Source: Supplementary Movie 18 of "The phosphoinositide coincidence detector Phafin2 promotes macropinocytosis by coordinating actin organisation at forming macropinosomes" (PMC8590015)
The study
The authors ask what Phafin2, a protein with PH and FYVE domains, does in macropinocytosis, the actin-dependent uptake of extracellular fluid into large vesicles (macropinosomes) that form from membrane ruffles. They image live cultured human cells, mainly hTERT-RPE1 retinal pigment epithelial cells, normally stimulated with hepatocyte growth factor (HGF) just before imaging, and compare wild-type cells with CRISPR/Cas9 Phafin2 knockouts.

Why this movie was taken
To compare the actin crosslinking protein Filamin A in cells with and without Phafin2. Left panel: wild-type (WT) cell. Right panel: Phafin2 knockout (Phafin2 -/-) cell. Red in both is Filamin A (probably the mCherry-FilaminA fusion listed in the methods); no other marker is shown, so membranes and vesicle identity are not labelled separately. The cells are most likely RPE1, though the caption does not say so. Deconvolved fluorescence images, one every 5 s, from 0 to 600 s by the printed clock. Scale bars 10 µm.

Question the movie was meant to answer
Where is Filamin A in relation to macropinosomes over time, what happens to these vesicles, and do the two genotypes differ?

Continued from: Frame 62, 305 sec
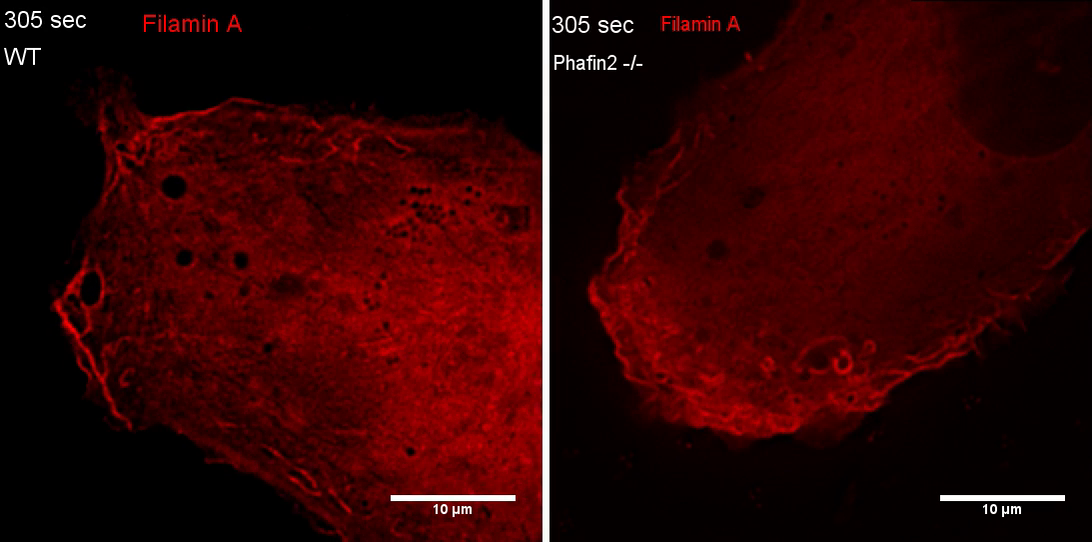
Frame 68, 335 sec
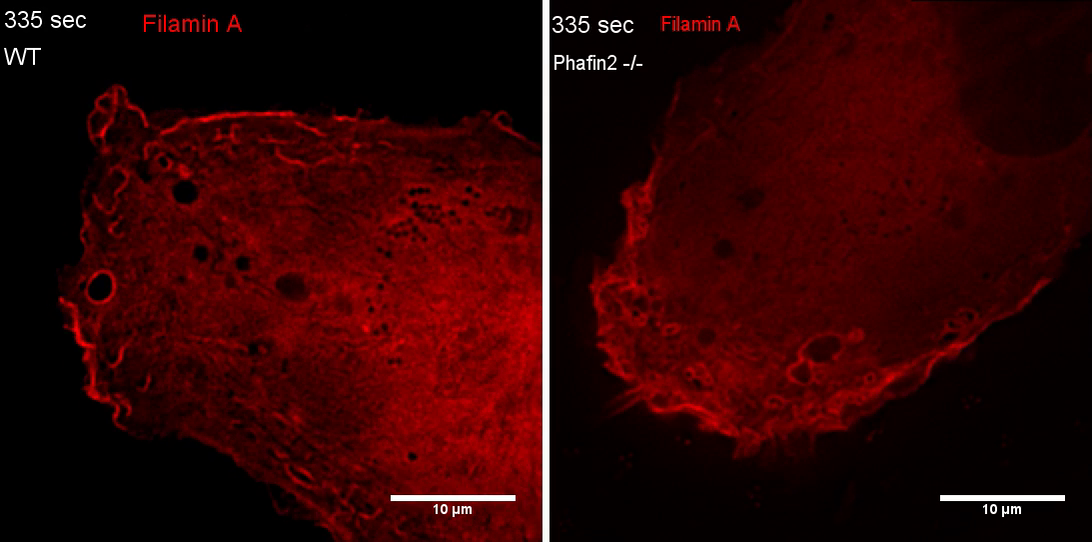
The knockout's large flank vesicle becomes recoated, but it deforms rather than vanishes. The thin Filamin A arc extends around most of its rim by 315-320 s, while a coated, triangular extension grows toward the ruffling margin and becomes a rounded lobe by 335 s. Cortical actin may be pulling out a tubule, although a neighbouring vesicle docking there would look similar. The lumen is still about 3 µm long, so recoating does not lead promptly to loss. The horseshoe-shaped ring at its end loses its lumen from 310 s, shrinks and breaks into fragments by 330 s, by collapse or by drawing back into the large vesicle. Behind the ruffling front, the vesicle that had shed its coat stays bare and appears to enlarge to about 1.5 µm by 335 s, while small coated loops crowd that front.

In the wild type, the oval tip profile becomes a round, evenly coated ring of about 2.3 µm and separates from the ruffle, which supports cup closure. The corner vesicle remains largely bare and moves about 1 µm inward, even though new coated loops form nearby.

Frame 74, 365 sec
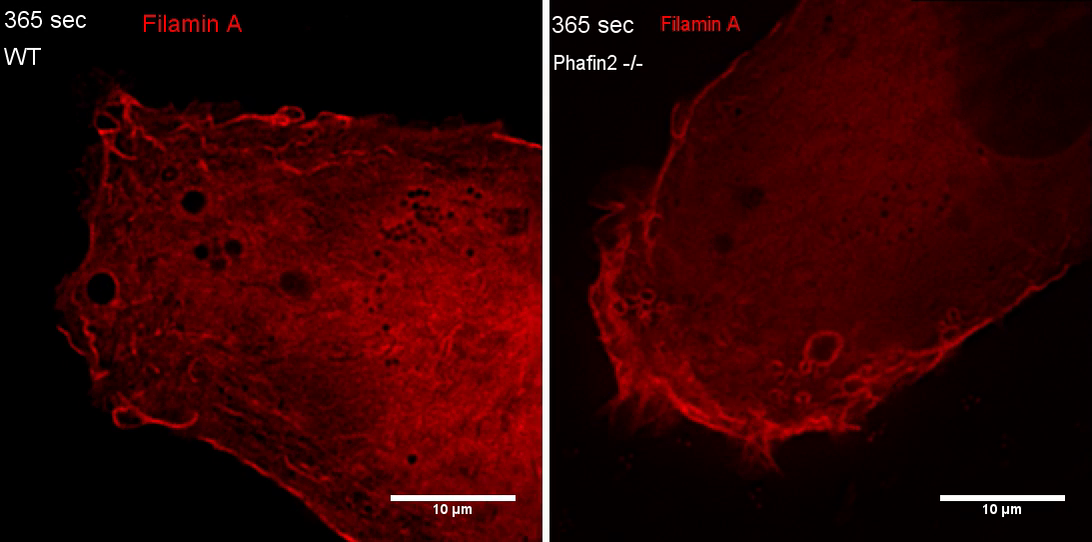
The wild-type tip vesicle now sheds its Filamin A, the third clear uncoating in this cell. Its even rim becomes patchy from about 340 s, and by 365 s a nearly bare lumen remains. The lumen, dented at 345-355 s, rounds out from under 2 to about 2.3 µm as a small bare void beside it disappears, so release from its coat, fusion with that neighbour or both could explain the change. A Filamin A patch flares against the corner vesicle at 340-350 s but disperses without spreading into a coat, so bare wild-type vesicles can meet actin without being re-enclosed. Deeper bare voids converge, possibly before fusion, but stay distinct.

The knockout's large flank vesicle keeps its coat, now a thick, even ring, and rounds up as its length falls from about 3 to 2.5 µm. Its lobe shrinks from 350 s and is gone by 365 s. Since the main lumen does not enlarge, the lobe was probably a separate vesicle or one that pinched off, rather than a tubule draining back.

Behind the ruffling front, the knockout vesicle that had been bare for some 40 s vanishes between 335 and 340 s, leaving diffuse Filamin A. No coat was resolved first, so visible recoating does not precede every loss, and the abruptness suggests fusion with the plasma membrane or sudden collapse, although a local focus change is possible.

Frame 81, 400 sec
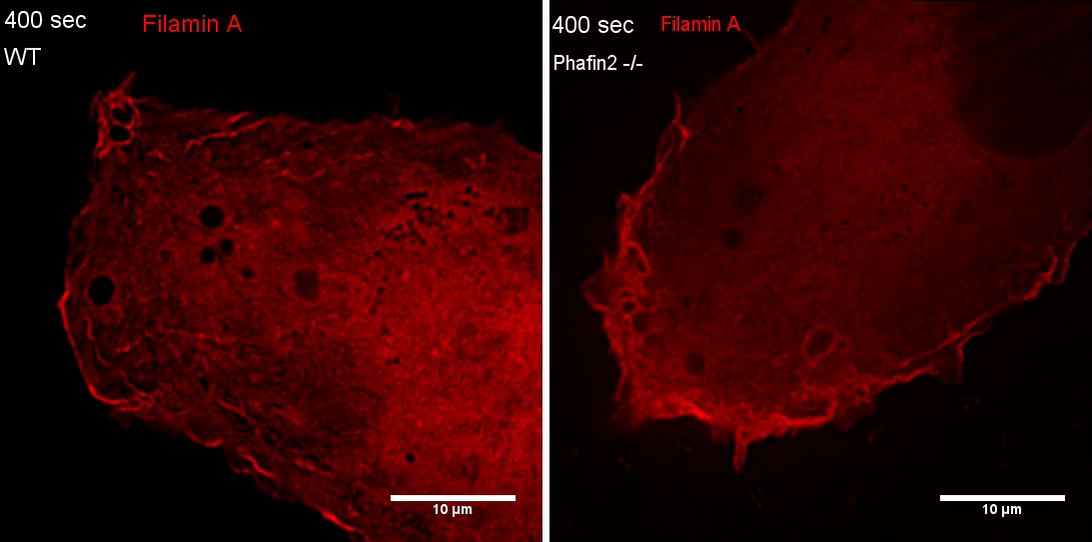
The knockout's large flank vesicle survives recoating but does not cleanly uncoat. Its Filamin A ring stays strong until about 380 s, then thins and dims as the vesicle narrows to a tapered profile. Its lumen also loses contrast, so partial uncoating, deflation and drift from focus all remain possible. A ring about 2 µm long closes up beside it at 370 s, shrinks steadily with a bright coat and is gone by 400 s, leaving no bare void: another coated vesicle or cup lost, this time without a visible bare phase.

Behind the knockout's ruffling front, a weakly rimmed void takes shape at 380-390 s near folding ruffles. It stays largely bare but contracts from about 2.2 to 1.6 µm by 400 s, so shrinkage need not require a strong coat. Small coated rings turn over along the same front.

The wild-type tip vesicle remains bare and full-sized as the margin spreads past it. The corner vesicle travels about 2 µm inward and reaches the deeper voids, where fusion becomes possible but is not yet seen.

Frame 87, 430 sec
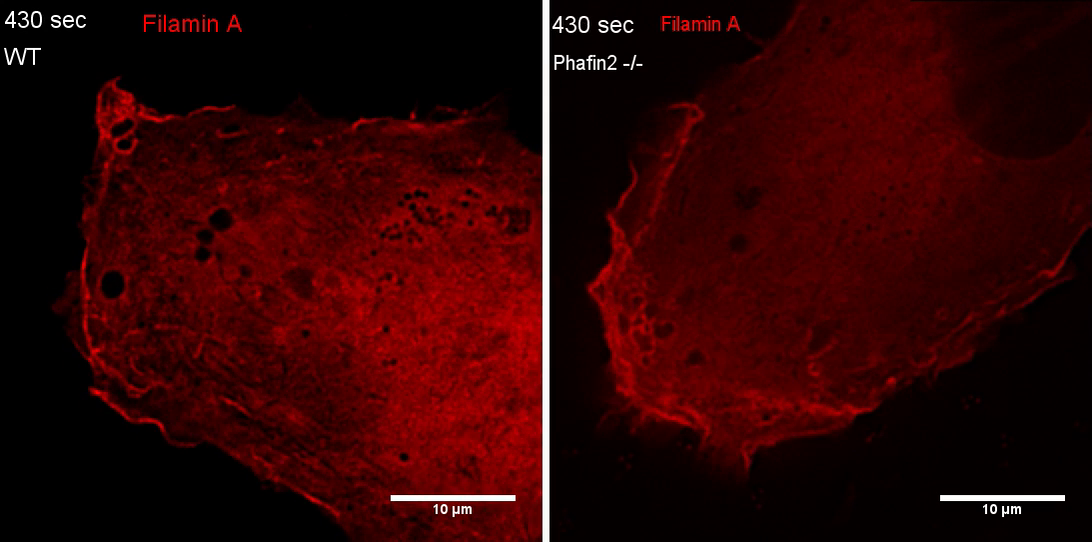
The knockout's large flank vesicle loses most of its Filamin A while its lumen persists in a distorted shape. Its ring breaks up by 410 s and shrinks to strands along opposite sides by 415 s, while the lumen narrows to a point facing the margin. By 430 s the lumen is dim and only a few strands remain. Uneven actin attachment may be pulling the vesicle out of shape; partial deflation, tubulation or drift from focus remain possible. The weakly rimmed void behind the ruffling front gains a thin rim at 420-425 s, then looks smaller and irregular at 430 s, perhaps the start of another recoating. Nearby, a chain of small coated rings crowds against a bare void.

The wild-type tip vesicle stays bare at about 2 µm, even though the Filamin A-rich margin withdraws to within about a micrometre of it. Deeper in, a smaller bare vesicle swings into contact with the larger corner-derived one, forming a chain; this fits docking, but their outlines remain separate. At the corner, two coated loops sharpen, probably new cups or vesicles.

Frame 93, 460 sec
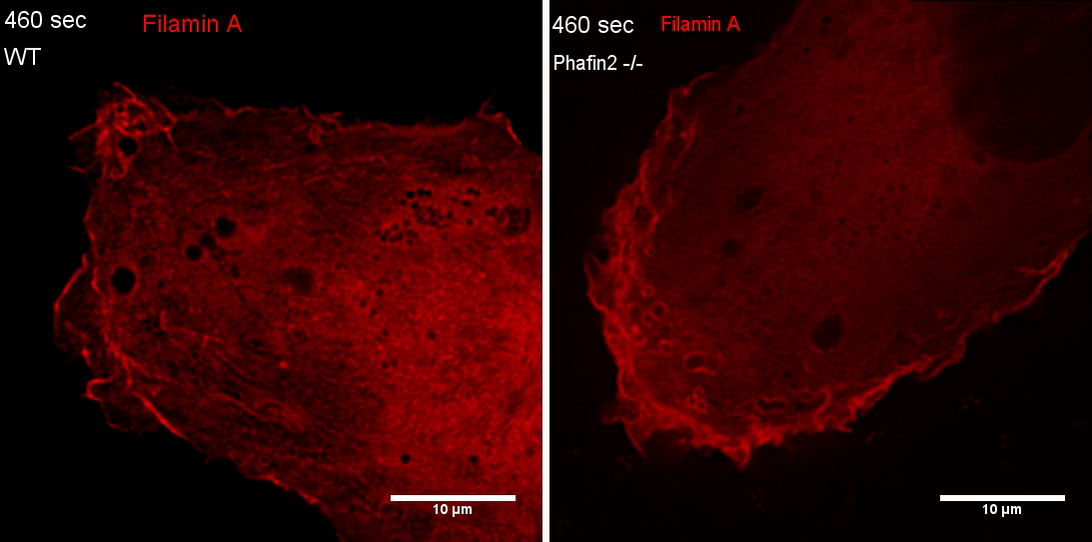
The knockout's large flank vesicle survives recoating and has now largely uncoated. Its dim lumen darkens from 435 s, looks two-lobed at 445 s, then becomes a smooth void about 2.5-3 µm across by 450-460 s, with only a thin Filamin A arc left. The neighbouring strands disperse as it rounds up, which fits release from tethering actin, though fusion of two vesicles or a return into focus could contribute. Recoating therefore does not doom every Phafin2-deficient vesicle.

Others fare differently. Beside the chain of small rings, the bare void gains a clear rim at 435-440 s, shrinks, turns irregular as that rim thins again and is lost by about 460 s. The void behind the ruffling front flattens as Filamin A arcs form on it at 455-460 s.

In the wild type, the two coated corner loops give way at about 440 s to one taller lumen that rounds up by 445 s, perhaps by fusion, and is mostly bare among dense ruffles by 460 s. The tip vesicle moves about 1 µm inward, still bare, and the three-vesicle chain straightens without fusing.

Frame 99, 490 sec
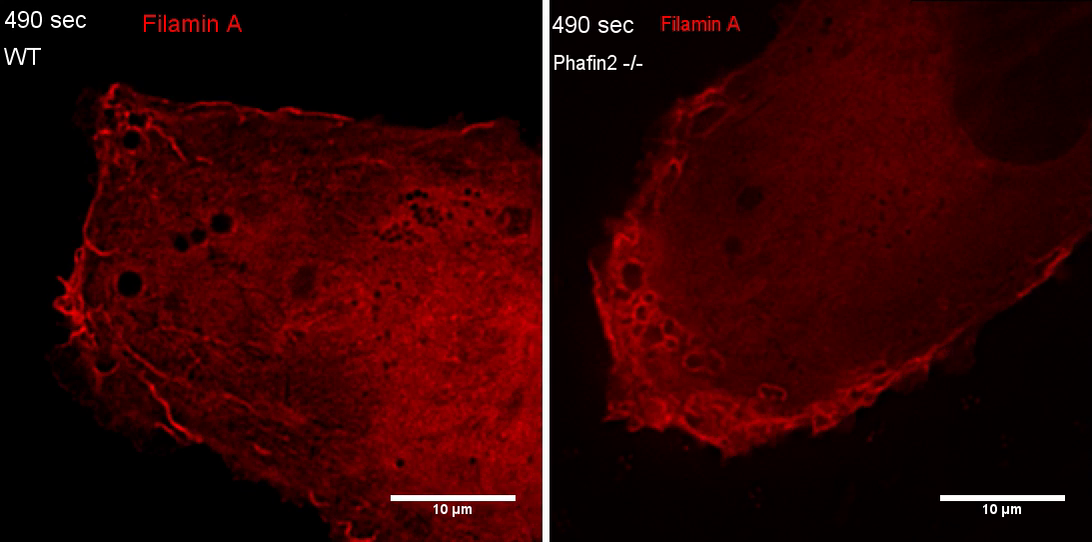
A large bare macropinosome in the Phafin2 knockout disappears abruptly, without recoating in view. The flank vesicle that had uncoated stays nearly rimless and over 2 µm across through 475 s; at 480 s only a faint, smaller outline remains, and by 485-490 s nothing but a trace. This is the second nearly bare knockout vesicle to vanish within about 5 s. In the same study, a knockout vesicle seen with a membrane marker also shrivels into short tubules within 5 s (Supplementary Movie 11), so sudden collapse or fusion back with the plasma membrane fits better than slow squeezing. No pore is seen, and a local focus change is possible, but two deeper bare voids persist. The vesicle outlived its coat by only about half a minute, so uncoating does not guarantee survival.

Behind the knockout's ruffling front, small rings stay thickly coated and crowd together, and a rimmed vesicle about 2 µm across emerges at 475-485 s. The flattened void keeps its partial coat.

In the wild type, a pair of small, bright corner rings fades at 485-490 s without leaving a clear lumen, while the thin-rimmed lumen beside them persists and darkens. The tip vesicle and three-vesicle chain remain bare and intact.

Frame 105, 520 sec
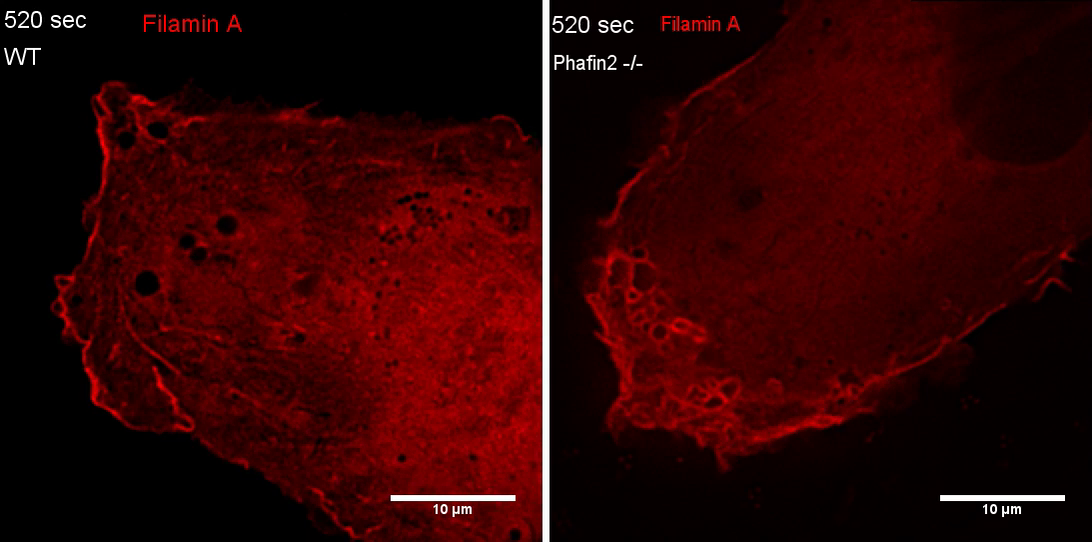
The Phafin2 knockout keeps its vesicles crowded in Filamin A-rich cortex, where their coats come and go. Of two thin-rimmed vesicles behind the ruffling front, the flattened one loses its rim at 505-515 s but not its lumen, and by 520 s it is a nearly bare void of about 2 µm. The other, nearer the ruffling edge, contracts from about 2 to 1 µm, briefly brightens and is nearly gone by 520 s. Among the small rings, a weakly rimmed void of nearly 2 µm shrinks to a coated ring of about 1.2 µm by 520 s, so re-engagement with Filamin A again accompanies shrinkage. Neighbouring rings become strongly coated or elongate, and a cluster at the base of the front brightens from 505 s, probably through new actin assembly, though focus may contribute. The roughly 2 µm vesicle that emerged earlier persists, but its lumen loses contrast and its rim opens.

In the wild type, a partly coated corner vesicle, elongated at 500-510 s, rounds up and moves inward by about 2 µm with an arc of Filamin A still on one side. The tip vesicle, still bare, advances 1-2 µm. The chain bends into a triangle, and its large member draws about 1 µm away from the two smaller ones without fusing. A small void beside the tip ruffle disappears by about 500 s, so wild-type vesicles or cups are sometimes lost too.

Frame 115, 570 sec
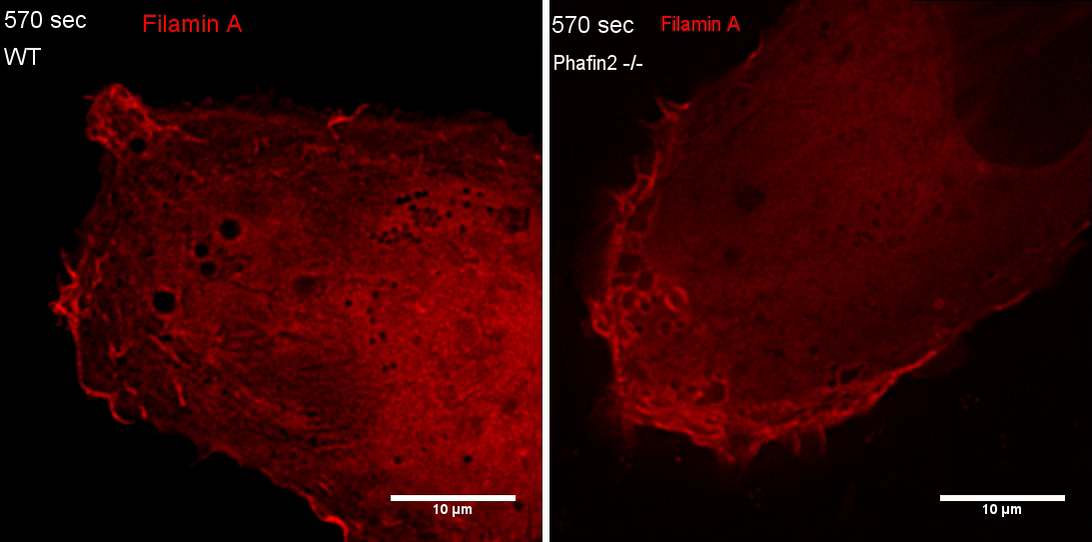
Three fates now run side by side in the Phafin2 knockout. Behind the ruffling front, the bare void of about 2 µm is sharp at 530 s and gone at 535 s, the third nearly bare knockout vesicle to vanish within 5 s. Beside it, a ring about 1.4 µm across holds its coat to 555 s, then dims as its lumen narrows, and only a weak outline remains at 570 s. At the base of the front, two touching rings resolve by 530-535 s. One contracts inside its coat to well under 1 µm by 565 s and is nearly gone at 570 s. The other sheds its coat at 540-550 s and persists as a bare void of about 1.1 µm, so a vesicle can uncoat and outlast a coated neighbour without Phafin2. At the side margin, loops flatten by 545 s, and a bare void of nearly 2 µm that appears there at 555 s gains Filamin A arcs from 560 s.

The wild-type tip vesicle moves about 2 µm further in, bare, and the three-vesicle group stays bare and unfused. However, one of the two corner vesicles completes a bright rim by 535 s, shrinks at 540-545 s and is gone by 555 s. Wild-type vesicles can therefore apparently recoat and fail too, so any Phafin2 effect is probably one of frequency or duration.

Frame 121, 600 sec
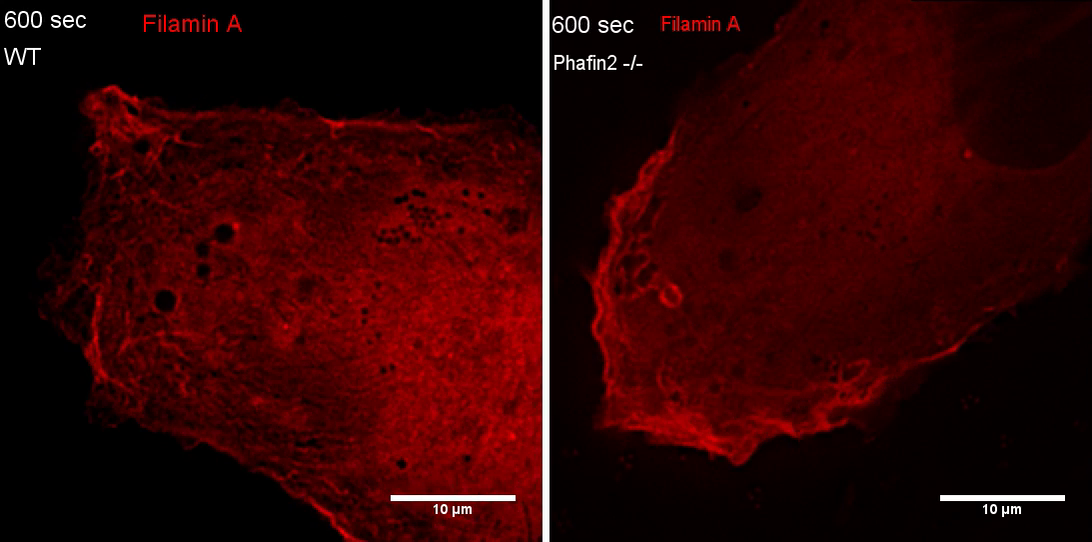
The Phafin2 knockout ends with Filamin A engaged on several vesicles near the margin, yet not on all. At the side margin, the arcs around the former bare void close into a bright ring of about 1.8 µm by 580 s, and it keeps this coat to 600 s without shrinking to nothing. Its neighbours shrink into a thick-walled network as the margin folds over, while two small rings nearby are lost by about 585 s. Near the base of the ruffling front, a rimmed vesicle of almost 2 µm shrinks to under 1 µm with a weak rim by 600 s, through collapse, fluid loss or focus drift. The vesicle that uncoated beside it stays bare to the end. On the flank, Filamin A strands close around a group of bare voids.

The wild-type tip vesicle and the three-vesicle group stay bare and unfused as a thin veil spreads from the tip. The remaining corner vesicle looks smaller at 600 s, with Filamin A gathering beside it. Overall, Phafin2 probably favours lasting separation of macropinosomes from cortical actin and their survival, rather than coat formation or initial shedding, though one cell per genotype cannot establish this.

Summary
In both cells, Filamin A crosslinks actin in ruffles whose cups probably close into macropinosomes, which must leave this cortical meshwork to mature. In the wild type, the edge vesicle shed its coat by 20 s, and the paired voids there appeared to fuse at 95-105 s. The corner vesicle formed by about 95 s and uncoated at 140-150 s; the tip vesicle rounded up by 335 s and uncoated by 365 s. Both moved inward and were still bare at 600 s, somewhat smaller than when they uncoated. Not all succeeded: two bare or partly coated vesicles gained a rim, shrank and were lost (35-60 s and 535-555 s).

The knockout also ruffled, formed coated vesicles and uncoated several (45-70, 120-130, 280-295, 430-460 and 540-550 s). Others regained Filamin A, shrank and vanished (190-240 and 260-285 s). Three nearly bare vesicles of 1.5 µm or more disappeared within about 5 s (335-340, 475-480 and 530-535 s). One small uncoated vesicle and some deeper voids persisted. Collapse or fusion back with the plasma membrane probably explains the losses, but neither was seen directly.

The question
Partly answered. Filamin A surrounds forming and newborn macropinosomes in both genotypes. In the wild type it usually leaves once, and the bare vesicle moves inward and lasts for minutes (from 150 and 365 s to 600 s). In the knockout, shedding also occurs, but vesicles more often keep or regain Filamin A and shrink near the margin, and large ones that uncoat there usually last under a minute. The study's own description of this movie stresses prolonged Filamin A and frequent collapse in the knockout; these frames fit frequent loss and repeated re-engagement, but not a complete inability to shed. Phafin2 therefore probably favours lasting separation from cortical actin and vesicle survival, rather than coat formation or first shedding. Exceptions occur in both cells. With one cell per genotype, no membrane or fluid marker and a single focal plane, vesicle sealing, cause of loss and frequency remain unproven.

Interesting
1. Recoated vesicles shrink before vanishing, in the knockout (190-240 s, 265-285 s) and once or twice in the wild type (35-60 s, 535-555 s). Actin may squeeze them. Alternatively, the coat may follow a reopened pore: in secretory cells, actin coats form on vesicles shortly after fusion with the plasma membrane and then compress them (PMC6700138). The sequence is fairly secure, its cause uncertain. Image Filamin A with a membrane marker, dextran and myosin II in three dimensions, and inhibit myosin or Arp2/3 acutely.

2. Three knockout vesicles disappear within about 5 s while nearly bare. This suggests a second route to loss that needs no strong coat, and a membrane-marked knockout vesicle in the same study collapses equally fast (Supplementary Movie 11). Confidence is moderate, because local focus changes could contribute. A pH-sensitive surface-membrane reporter with preloaded dextran, imaged faster, would tell pore opening from internal collapse.

3. Two small wild-type bare vesicles stay in or near contact for minutes without fusing (415-600 s), and a larger one touches them at 430-490 s and then draws away, although an earlier pair apparently fused within about 10 s (95-105 s). Uncoating may permit fusion without being sufficient, with Rab5 or Rab7 and tethering status setting competence. Contact is clear in this plane; docking is a guess. Image Rabs and phosphoinositides, and perturb tethers.

